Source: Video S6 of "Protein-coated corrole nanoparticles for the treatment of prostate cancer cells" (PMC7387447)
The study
The authors coat small fluorescent corrole molecules with human serum albumin (HSA) to make nanoparticles, add them to cultured human DU-145 prostate cancer cells, and study how the corrole and the cells interact.

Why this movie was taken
It uses (2)H3, the free-base corrole without metal, as a structural comparison for its gallium complex (2)Ga; both have the same fluorescence quantum yield. Live DU-145 cells are filmed with (2)H3/HSA nanoparticles, in one grey-scale panel. Brightness should report corrole fluorescence, and no other dye is mentioned. Settings are probably those of the matching (2)Ga movie (IN Cell Analyzer 2000, ×20 objective, CFP excitation, CY3 emission, 20 µM added at time 0), but this is not confirmed for this file. The printed clock runs from 00:00 to 10:00, read as min:s; 21 frames, about 30 s apart. No scale bar.

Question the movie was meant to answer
Where is the corrole fluorescence relative to the cells, and does this change over 10 min?

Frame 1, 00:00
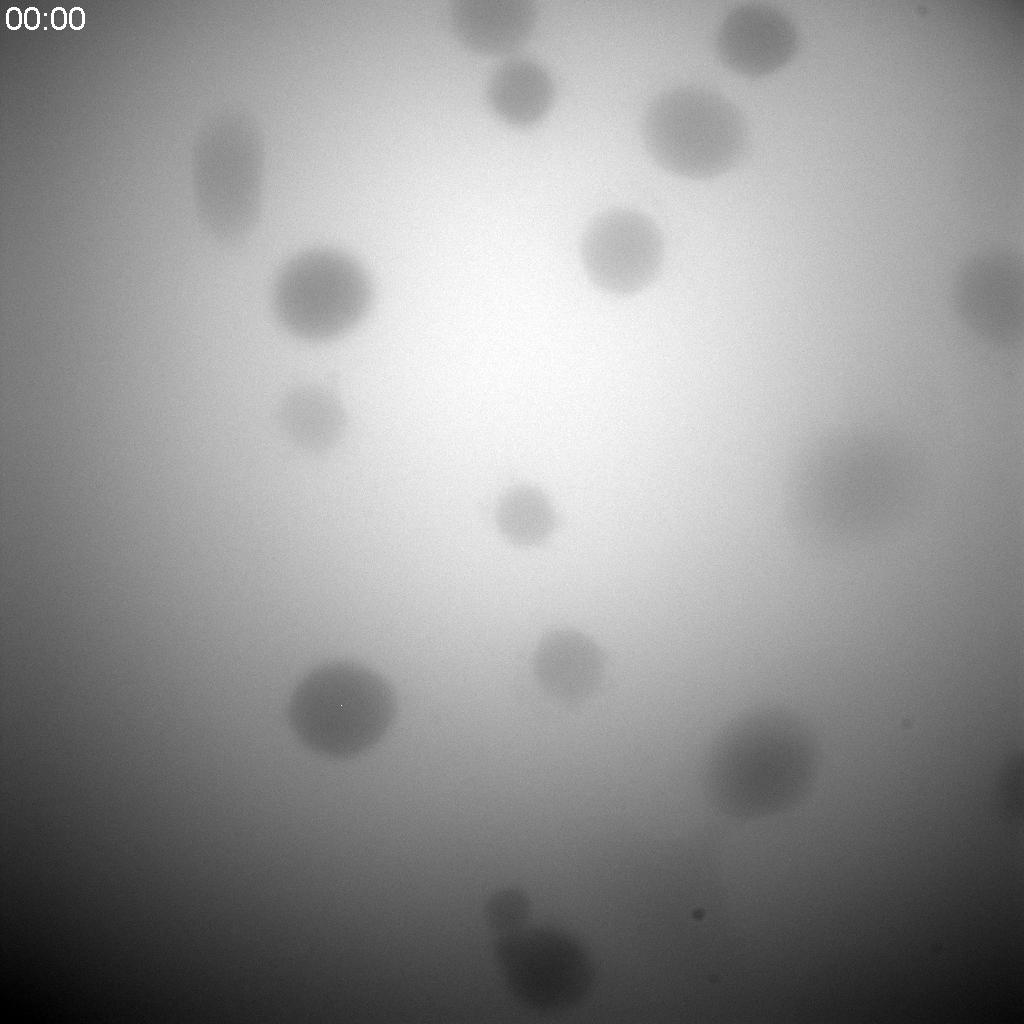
DU-145 cells, a human prostate carcinoma line, sit here in medium containing (2)H3, a metal-free fluorescent corrole carried in a coat of human serum albumin. Albumin normally carries hydrophobic molecules in blood, and the coat keeps the corrole dispersed in water. A cell could acquire it by endocytosing whole particles, usually over minutes to hours, or the corrole could leave albumin and partition into the plasma membrane, which can be faster. The movie asks whether either route moves fluorescence into the cells within 10 minutes, and whether losing the gallium changes that behaviour.

At time 0 the corrole is mostly outside. The cells stand out as dark, mostly round silhouettes in glowing medium, as expected if their intact membranes exclude the particles and their volume displaces fluorescent fluid. No cell shows a bright rim or bright endosome-like spots, so binding or uptake is not yet detectable. Widefield light from medium above and below the cells probably fills in the silhouettes, so their residual grey cannot be taken as internalised corrole, and illumination fades toward the field edges, so each cell should be judged against its adjacent medium. The rounded shapes suggest cells that are poorly spread or in suspension; attached DU-145 cells are typically flat and polygonal.

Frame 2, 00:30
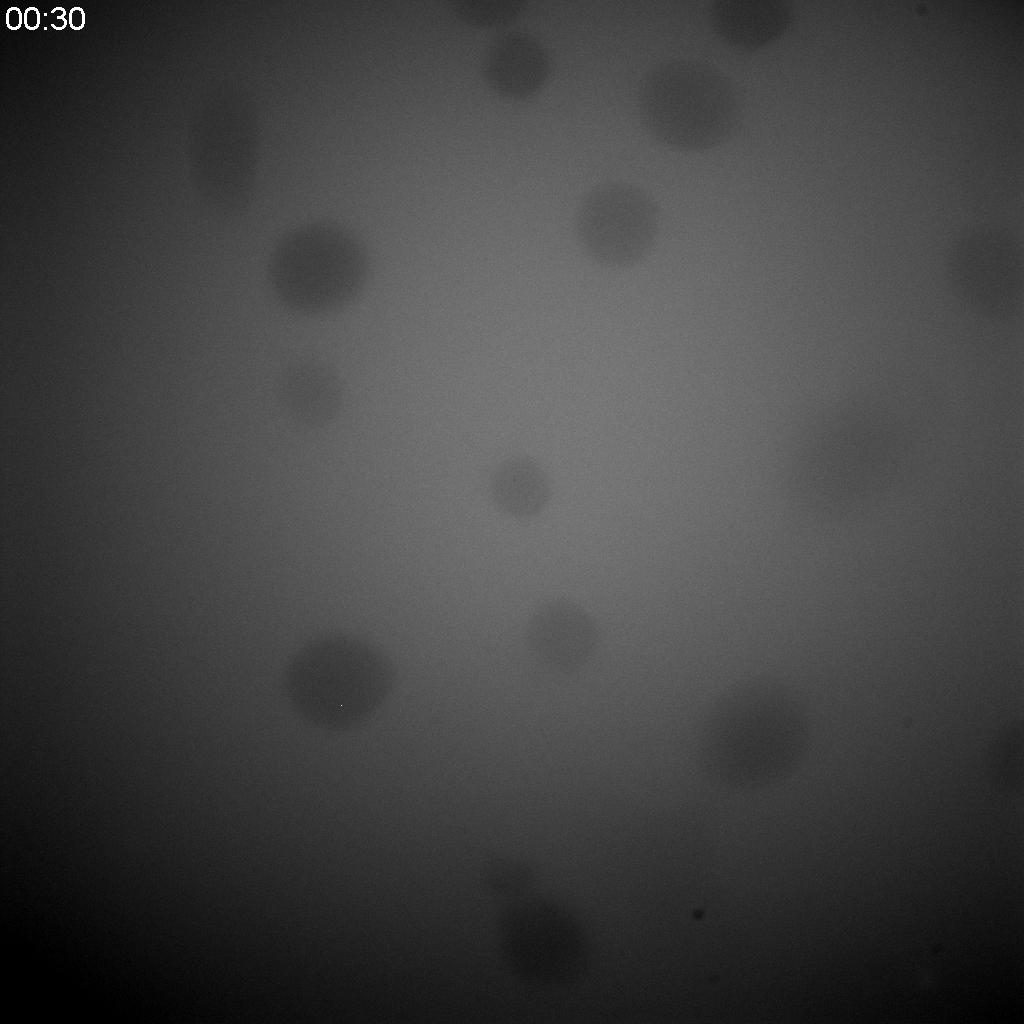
The corrole signal in the medium falls to less than half within 30 s, and the DU-145 cells dim almost in step with it. They stay darker than their surroundings, with no bright rims or spots, so cellular uptake has no visible support as the cause of the medium's loss. The match is not quite exact: every cell measured loses a little of its contrast, the large ones going from about 28% to 23% darker than the adjacent medium. Slight filling of the silhouettes could do this, either by corrole reaching the cells or by more light from medium above and below them.

Several explanations remain for the dimming. Freshly added nanoparticles may still be mixing or diluting, the corrole may be photobleaching, or its emission may be quenched; a change in exposure or lamp output would look the same.

Nearly all the cells shift together in one direction with little change in shape. That indicates flow or stage drift, not migration, because crawling cells would move independently and far more slowly.

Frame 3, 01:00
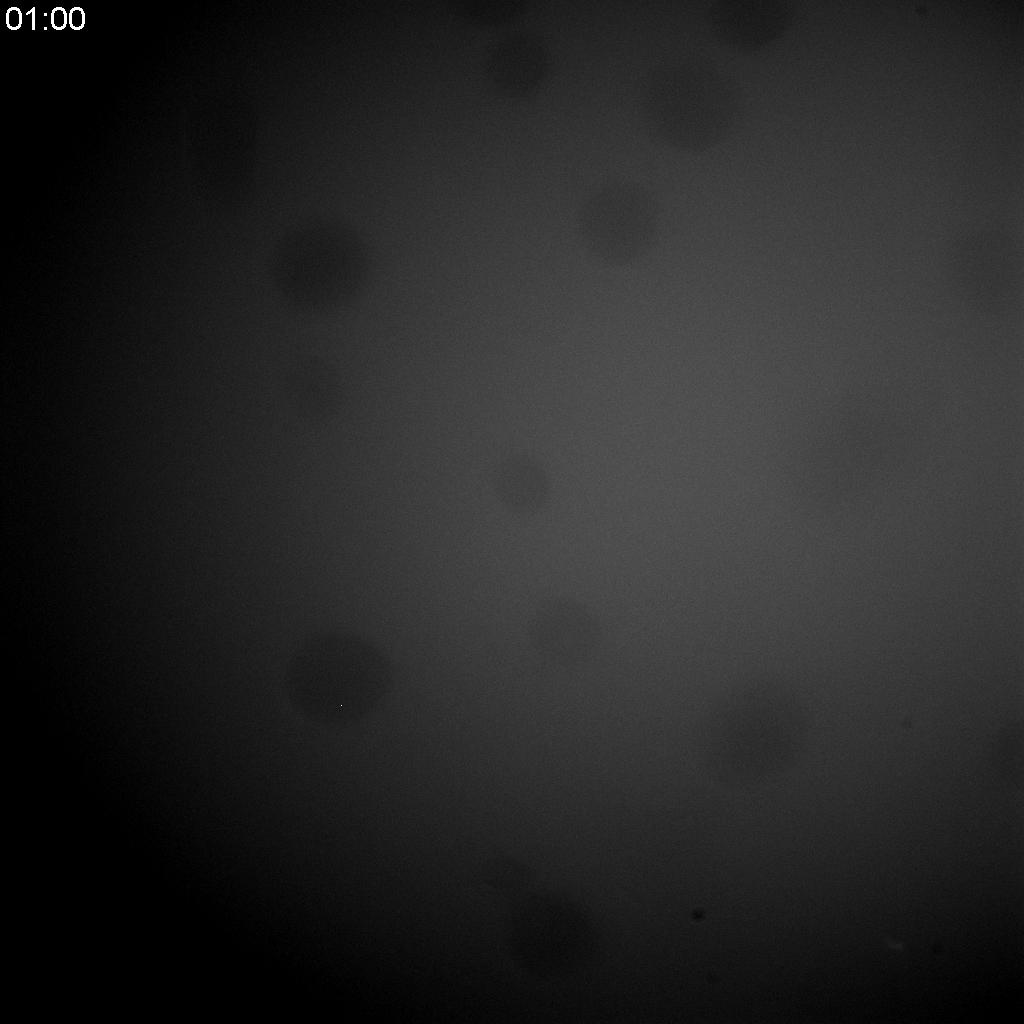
The medium keeps losing corrole fluorescence, and still none of it visibly concentrates in the DU-145 cells. Every cell that can be made out remains darker than the fluid beside it, without a complete bright rim or endosome-like spots. Cells in the better-lit part of the field lose more contrast, from roughly 10-19% to 7-14% darker than their medium. The fainter silhouettes have dimmed rather than brightened, but they dim less than the fluid beside them, so a small amount of corrole entering or coating them is possible, as is out-of-focus light.

The loss is uneven: the medium on one side of the field darkens strongly, with the corners falling to display black, while the opposite side falls much less, shifting the brightest region toward it. A simple drop in lamp output or exposure would scale the whole field together, so it cannot be the full explanation. Incomplete mixing of the added nanoparticles may contribute; bleaching or quenching could add to it, and a shift in illumination remains possible.

The cells now barely move, so the earlier common displacement was brief, as expected of settling fluid or stage after addition.

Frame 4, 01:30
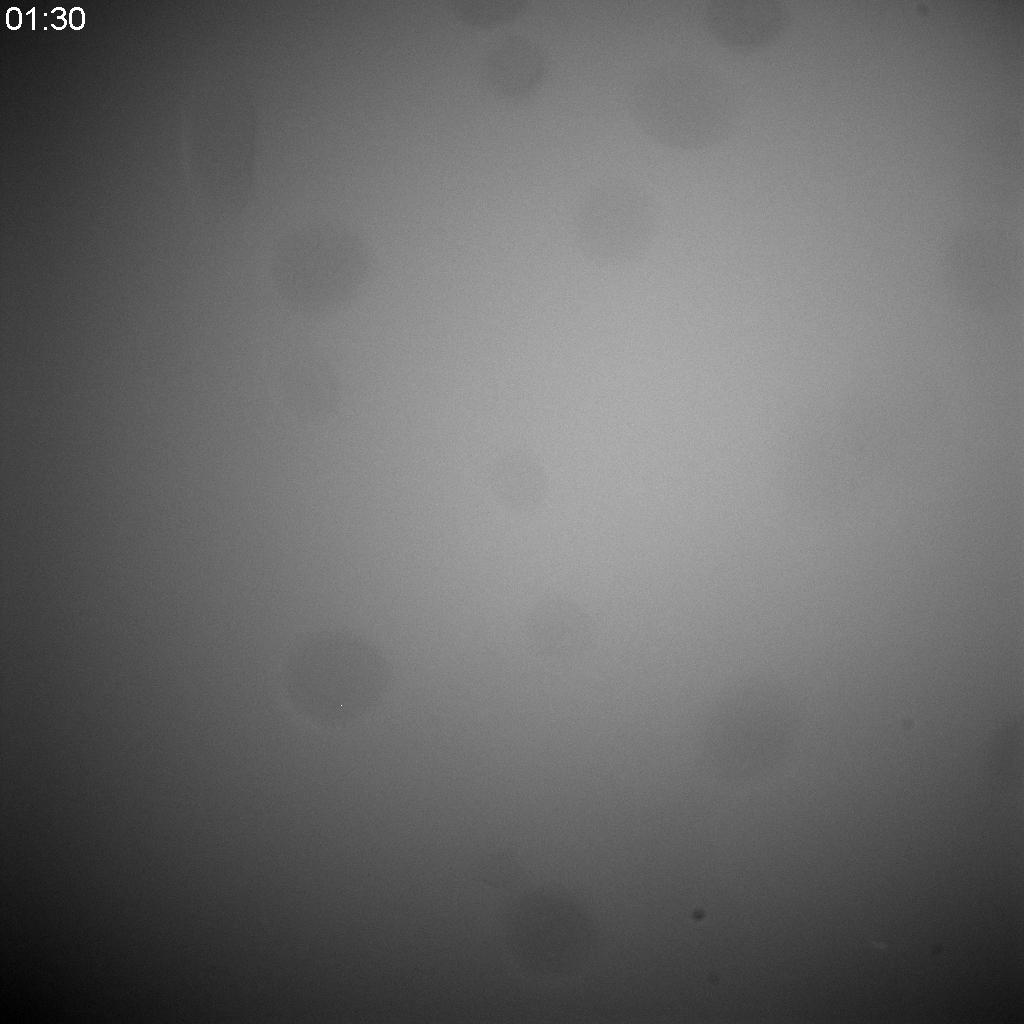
The DU-145 cells lose most of their contrast with the medium in this one 30 s step, the largest change in their relation to the corrole so far. Medium fluorescence rebounds across the field, roughly doubling at the centre and rising proportionally more on the dim side. The cells rise with it, so that most are now only about 3-6% darker than the fluid beside them, against roughly 7-25% at 01:00. They do not concentrate the corrole: none exceeds its medium, and none has a complete bright rim or endosome-like spots.

The rebound means irreversible bleaching or simple one-way dilution cannot be the main cause of the earlier fall. Brighter illumination of unchanged, corrole-free cells cannot be the whole story either, because it would enlarge the difference between cell and medium, whereas that difference shrinks slightly for most cells. The outlines are no blurrier, and some are crisper, so defocus is a poor explanation.

Two readings remain. Corrole may have rapidly entered or coated the cells, approaching its brightness outside. Alternatively, mixing may have put more glowing fluid above and below the cells, adding light over both. Widefield imaging cannot separate them. The cells stay rounded and hardly move, showing no visible response to the nanoparticles.

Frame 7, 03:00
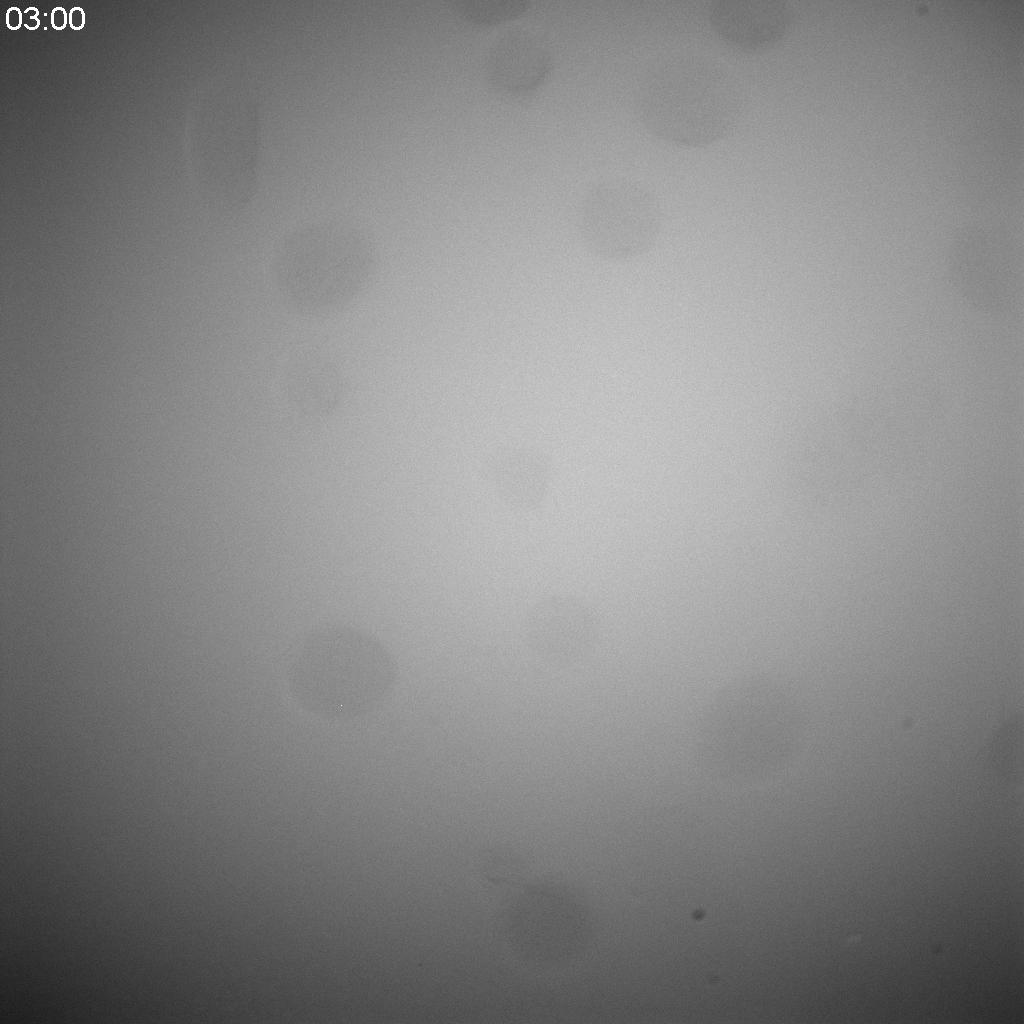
The DU-145 cells remain slightly darker than the (2)H3 medium at 3 minutes, while corrole signal keeps rising in the medium. The rise is stepwise over 90 s and proportionally largest on the side that had become dim, so the field evens out. Convective mixing could deliver particles there; diffusion alone would be slow for albumin-coated particles if they are around 100 nm, the size found for related corrole-albumin particles (PMC6381154). Recovering illumination could look the same.

Each discernible cell brightens with its adjacent medium and keeps almost the same 2-7% deficit it had at 01:30, so there is no further filling or accumulation. A small, steady deficit does not prove exclusion, since corrole inside at nearly the outside concentration would look alike. Several outlines, including that of the elongated cell, are crisper, probably from small changes in focus or cell height. The elongated cell's faint one-sided light border was already present and may be refraction; it is not convincing corrole binding. The pinpoint over one rounded cell stays fixed while that cell shifts slightly, so it is a camera pixel, not an endosome.

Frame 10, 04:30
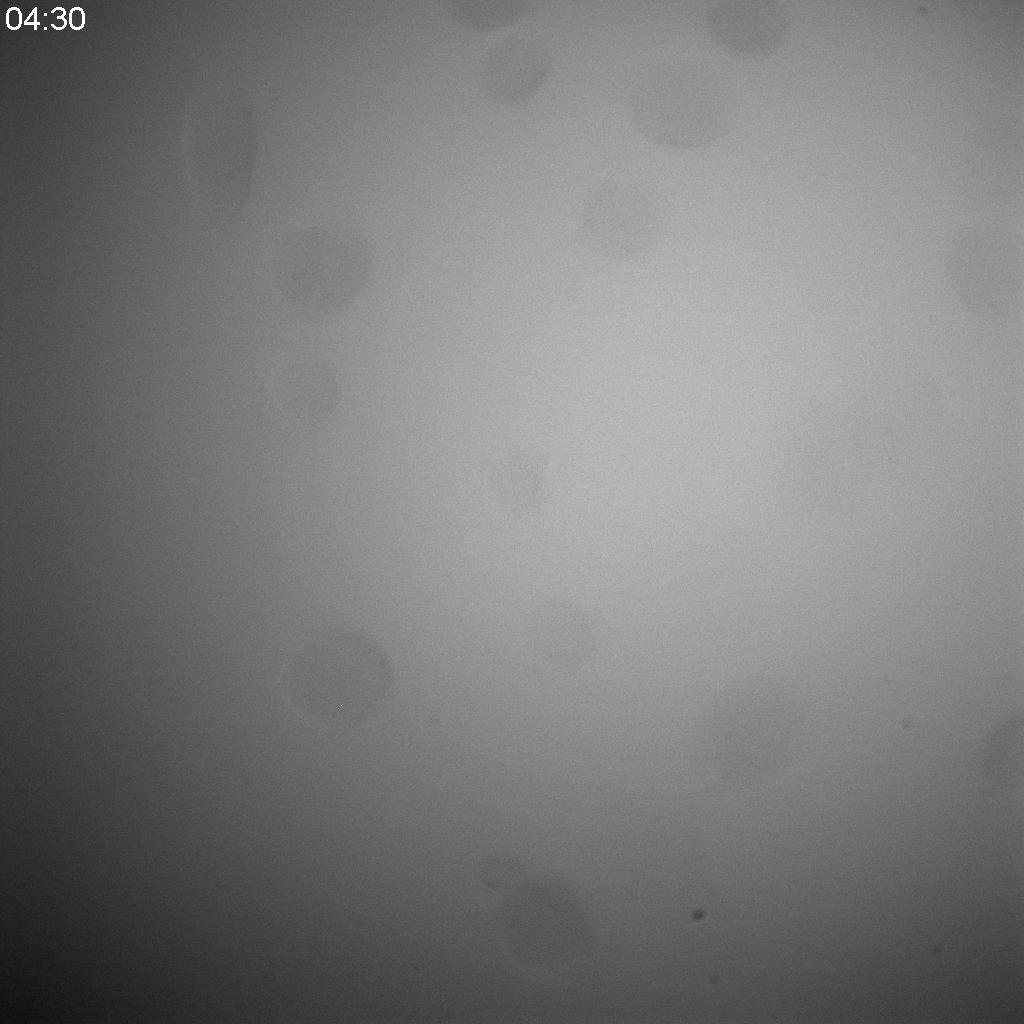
The DU-145 cells still do not visibly accumulate (2)H3 at 4.5 minutes. Each discernible cell remains darker than its adjacent medium, by nearly the same small fraction as at 3 minutes and without endosome-like spots or a complete bright rim, so neither endocytosis nor membrane loading is detectable here.

The medium's evening-out at 3 minutes did not last, which weakens the suggestion that mixing was delivering corrole to the dim side. Signal falls across most of the field within 30 s, then partly recovers near the centre and slightly exceeds its 3-minute level on the brighter side, while the opposite side stays about a quarter dimmer. Simple mixing should not recreate a gradient; moving fluid could, but fluctuating illumination now seems more likely.

Light crescents are clearer on the elongated cell and a large rounded cell, both on the side away from the field centre. Corrole binding around the membrane should not favour one side, so refraction by thick cells is more likely. The lowest cell's small neighbouring lobe is also clearer; it could be a bleb or another cell coming into focus.

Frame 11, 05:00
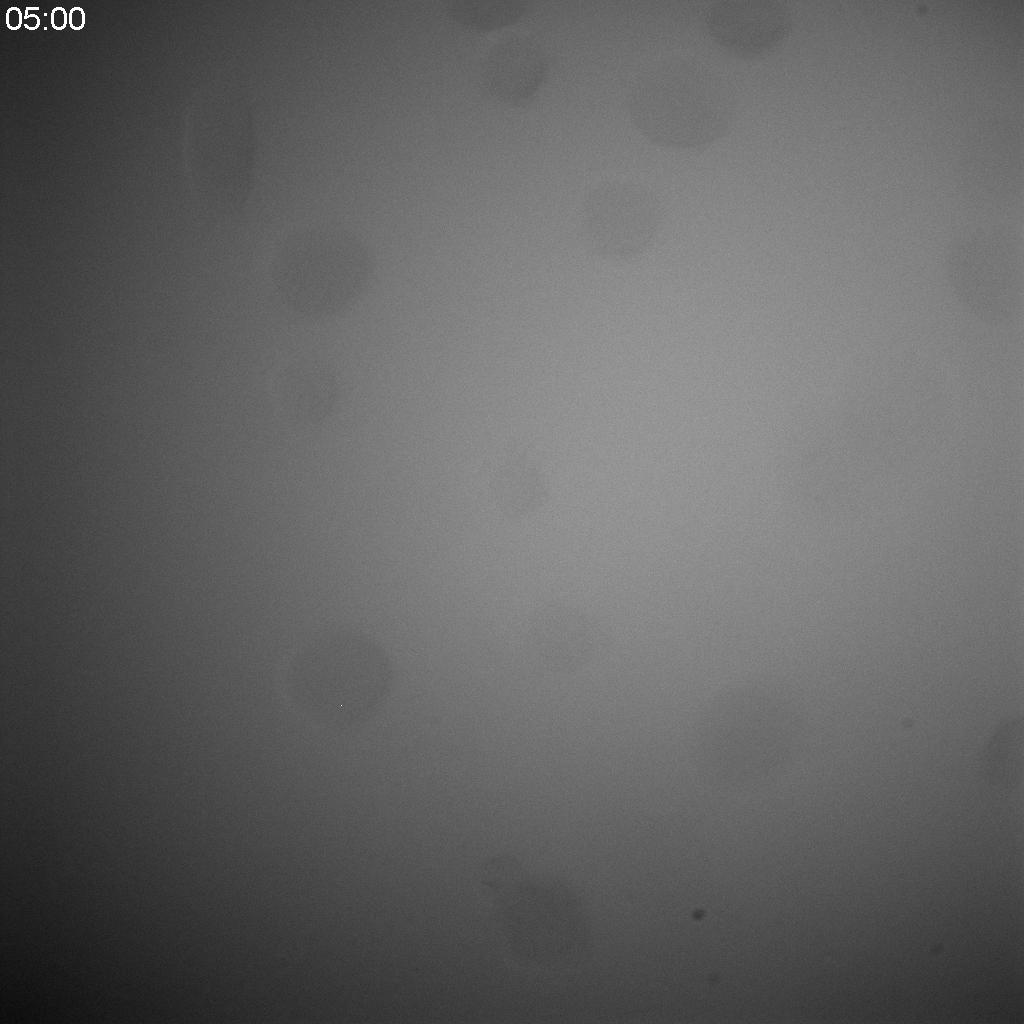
The DU-145 cells show no accumulation of (2)H3 at 5 minutes, halfway through the movie. Medium fluorescence falls by roughly a fifth near the centre, and the cells dim with it instead of gaining what the medium loses. Each discernible cell stays slightly darker than its surroundings, with no endosome-like spots or continuous bright rim. Corrole inside at or below the outside level could be hidden by out-of-focus light from the medium, but concentration above the medium is not happening.

The dimming is broad this time and largely preserves the existing gradient, which fits fluctuating illumination better than particles being redistributed, although bleaching could contribute.

The light crescent on the large rounded cell nearly disappears, while the elongated cell keeps only a thin one. Stably membrane-bound corrole should not come and go this way, so refraction with slight focus change remains the better reading. The cells hold their positions and rounded shapes, and none visibly blebs or swells in response to the nanoparticles.

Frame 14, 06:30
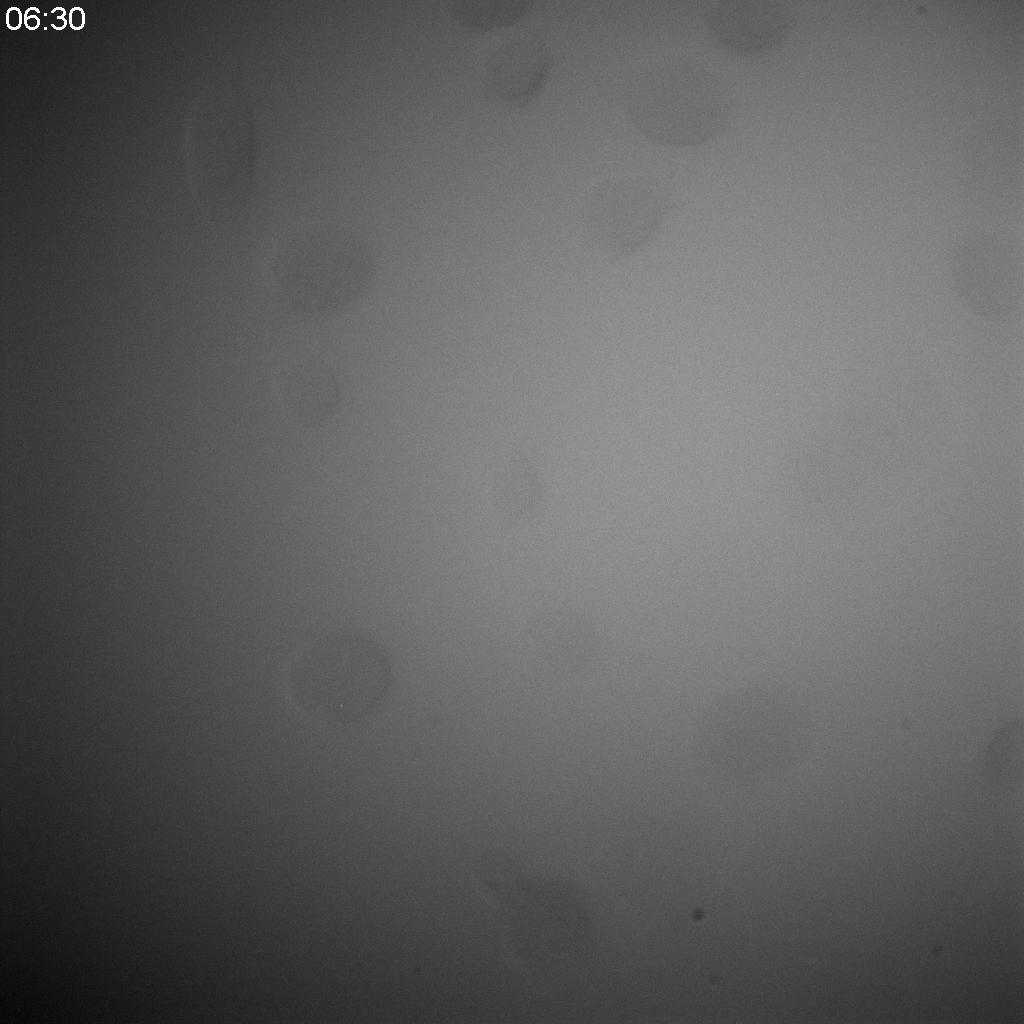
The DU-145 cells and the (2)H3 medium change little between 5 and 6.5 minutes, and there is still no visible uptake. Each discernible cell stays slightly darker than its adjacent medium, without endosome-like spots or a continuous bright rim. The steadier medium signal makes this a cleaner test than the earlier intervals: strong loading would have brightened the cells against a nearly constant background, although weak loading could still be hidden by out-of-focus light. It also argues against rapid, continuous bleaching of the free-base corrole under these conditions.

The light crescent on the large rounded cell returns, and the elongated cell pairs its light edge with a dark edge on the opposite side, toward the field centre. Paired light and dark edges that vary with focus strengthen the refraction reading over membrane-bound corrole. The cells make only slight positional shifts and stay rounded, with no visible swelling or collapse. The lobe beside the lowest cell persists without clear growth, so it gives no evidence of progressive blebbing.

